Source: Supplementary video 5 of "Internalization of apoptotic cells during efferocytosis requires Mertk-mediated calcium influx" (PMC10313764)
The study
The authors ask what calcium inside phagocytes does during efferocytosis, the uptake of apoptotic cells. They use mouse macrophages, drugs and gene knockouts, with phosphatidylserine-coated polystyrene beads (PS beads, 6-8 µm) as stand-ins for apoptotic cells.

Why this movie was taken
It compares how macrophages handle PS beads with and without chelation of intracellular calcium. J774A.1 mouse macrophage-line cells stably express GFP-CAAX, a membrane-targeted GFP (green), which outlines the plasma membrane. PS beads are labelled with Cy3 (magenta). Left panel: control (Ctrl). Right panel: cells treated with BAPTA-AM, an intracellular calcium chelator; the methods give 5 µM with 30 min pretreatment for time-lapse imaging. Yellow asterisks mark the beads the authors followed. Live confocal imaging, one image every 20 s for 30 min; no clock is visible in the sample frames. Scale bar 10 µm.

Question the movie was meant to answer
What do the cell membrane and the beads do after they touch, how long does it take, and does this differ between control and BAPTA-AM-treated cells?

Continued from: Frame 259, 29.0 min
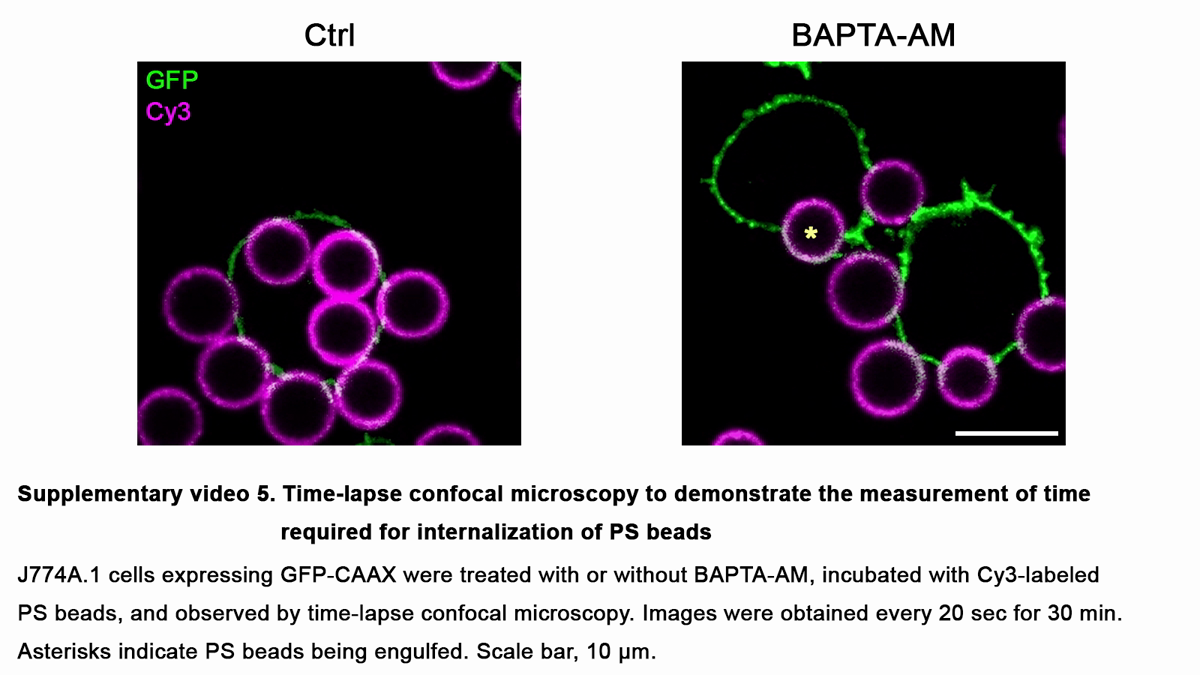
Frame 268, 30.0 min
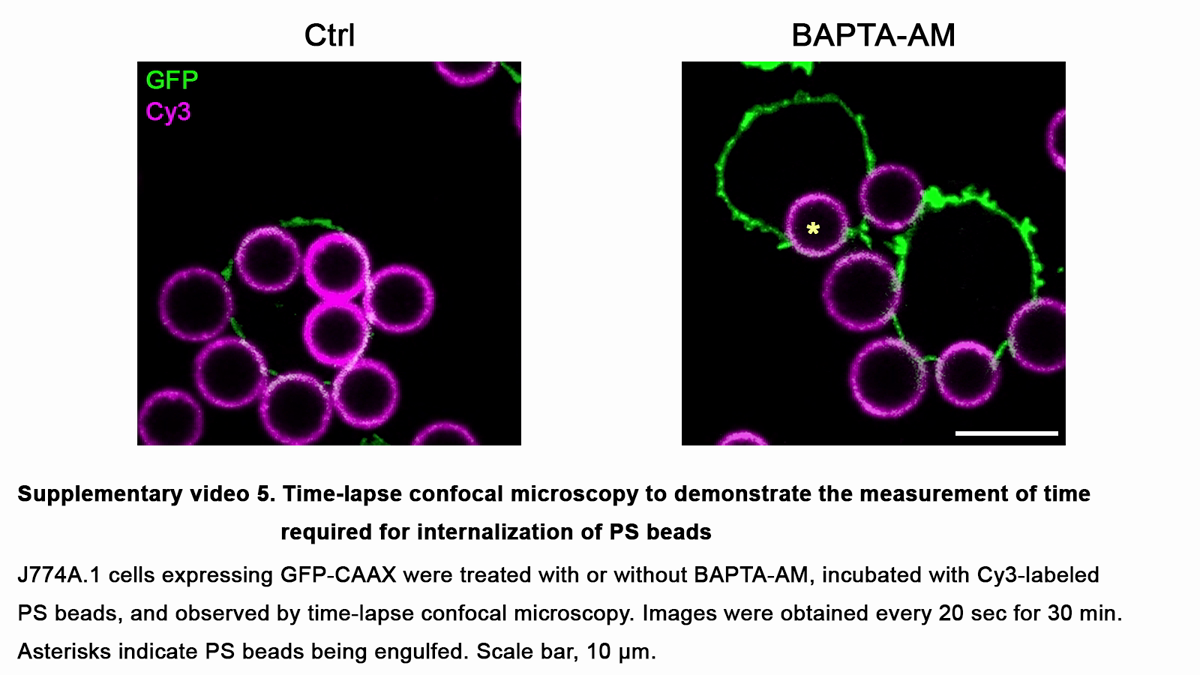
The BAPTA-AM-treated upper cell is still drawing in its followed bead as the recording ends. The bead moves about another 0.6 µm cellward while the large bead beneath it hardly moves. It now sits mostly inside the cell outline, with GFP-CAAX along its outer face and short lips at either side, probably the last of the cup's advancing membrane. Part of this shift is the cell itself sliding. The asterisk remains and the membrane line is not clearly continuous, so uptake is close but not shown complete. The larger cell's sheet breaks into short spikes and a thick ruffle beside the shared bead.

The control macrophage raises brief ruffles at its crown but starts no cup. Its fourth bead moves with the cell, behind membrane, while several others stay bound outside.

Over 30 min, the control cell apparently takes in four beads and the treated cell almost one. That fits calcium supporting prompt cup initiation, though the control's own 20-minute wait means many cells are needed to establish it.

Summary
Macrophages bind phosphatidylserine on the beads, then probably use actin to push plasma membrane around them until the cup rim seals. The control cell bound beads repeatedly but wrapped them selectively. One bead touched it at about 4.0 min, was ringed by membrane from 4.7 min and appeared internalised by 6.1 min. A second was drawn in by about 9.4 min and a third by 10.2 min. The shoulder bead, bound from the start, was cupped only from about 24 min and appeared internalised by 26.3 min. Several others stayed bound outside.

The BAPTA-AM-treated cells also bound beads and kept ruffling, but no ruffle became a lasting cup around the followed bead until about 28 min. That bead travelled about 4 µm by 16.5 min, yet the large bead beside it moved almost as far. Relative to the upper cell's centre it came about 2 µm closer by 11 min, then stalled. Its contact widened again from about 21 min. At 30.0 min it was mostly inside and still marked.

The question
The movie answers partly. After contact, control membrane climbed over beads, which then moved inward. Lasting cup to apparent uptake took about 1.5 to 2.5 minutes (4.7-6.1, 7.8-10.2 and 24.0-26.3 min), whereas contact to uptake took about two minutes, about four minutes (third bead, 6.1-10.2 min) or over 26. The treated cell held its followed bead from 0.0 min, yet covered its outer face in about a minute (28.1-29.0 min). Four uptakes against almost one fits calcium chelation slowing engulfment, mostly before visible wrapping. Single cells, unequal bead encounters, unseen sealing and the control's own slow bead prevent a firm conclusion from this movie alone. The authors' companion movie of primary macrophages points the same way: marks stay about 4-11 min on 12 control beads but 12-26 min on five treated ones. Delay need not mean less final uptake: in another study, BAPTA-AM did not reduce apoptotic-cell engulfment by macrophages, but blocked phagosome acidification (PMC9184625).

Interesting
First, the control cell engulfed later arrivals before its long-bound shoulder bead. Cup initiation may depend on local signalling, ligand density or contact geometry. In antibody-driven phagocytosis, wider ligand spacing delayed initiation by about five minutes without slowing completion (PMC8175083), the same pattern as here. I am confident of the order, not the cause. Imaging calcium and F-actin at each contact, with bead ligand measured, would test this.

Second, GFP faded from the cytoplasmic side of beads, already at the third cup's base by 8.4 min, before apparent closure. It was also scarce where the shoulder bead was merely bound (15-20 min), so its absence does not mark a sealed phagosome. The probe may leave as membrane charge changes, be excluded from tight contacts, or be too faint. I am moderately sure of the absence. A charge-independent membrane marker imaged in 3D alongside a surface-charge probe would separate these.

Third, the control surface became smoother by about 7 min, after just one uptake, while the treated cells stayed spikier. Membrane use by three uptakes therefore cannot explain the change, and the fourth uptake argues against exhaustion. GFP also dimmed to about half by then, which could hide thin ruffles. Confidence is low with so few cells. Membrane-tension measurements before and after uptake, with bead-free controls, would test it.

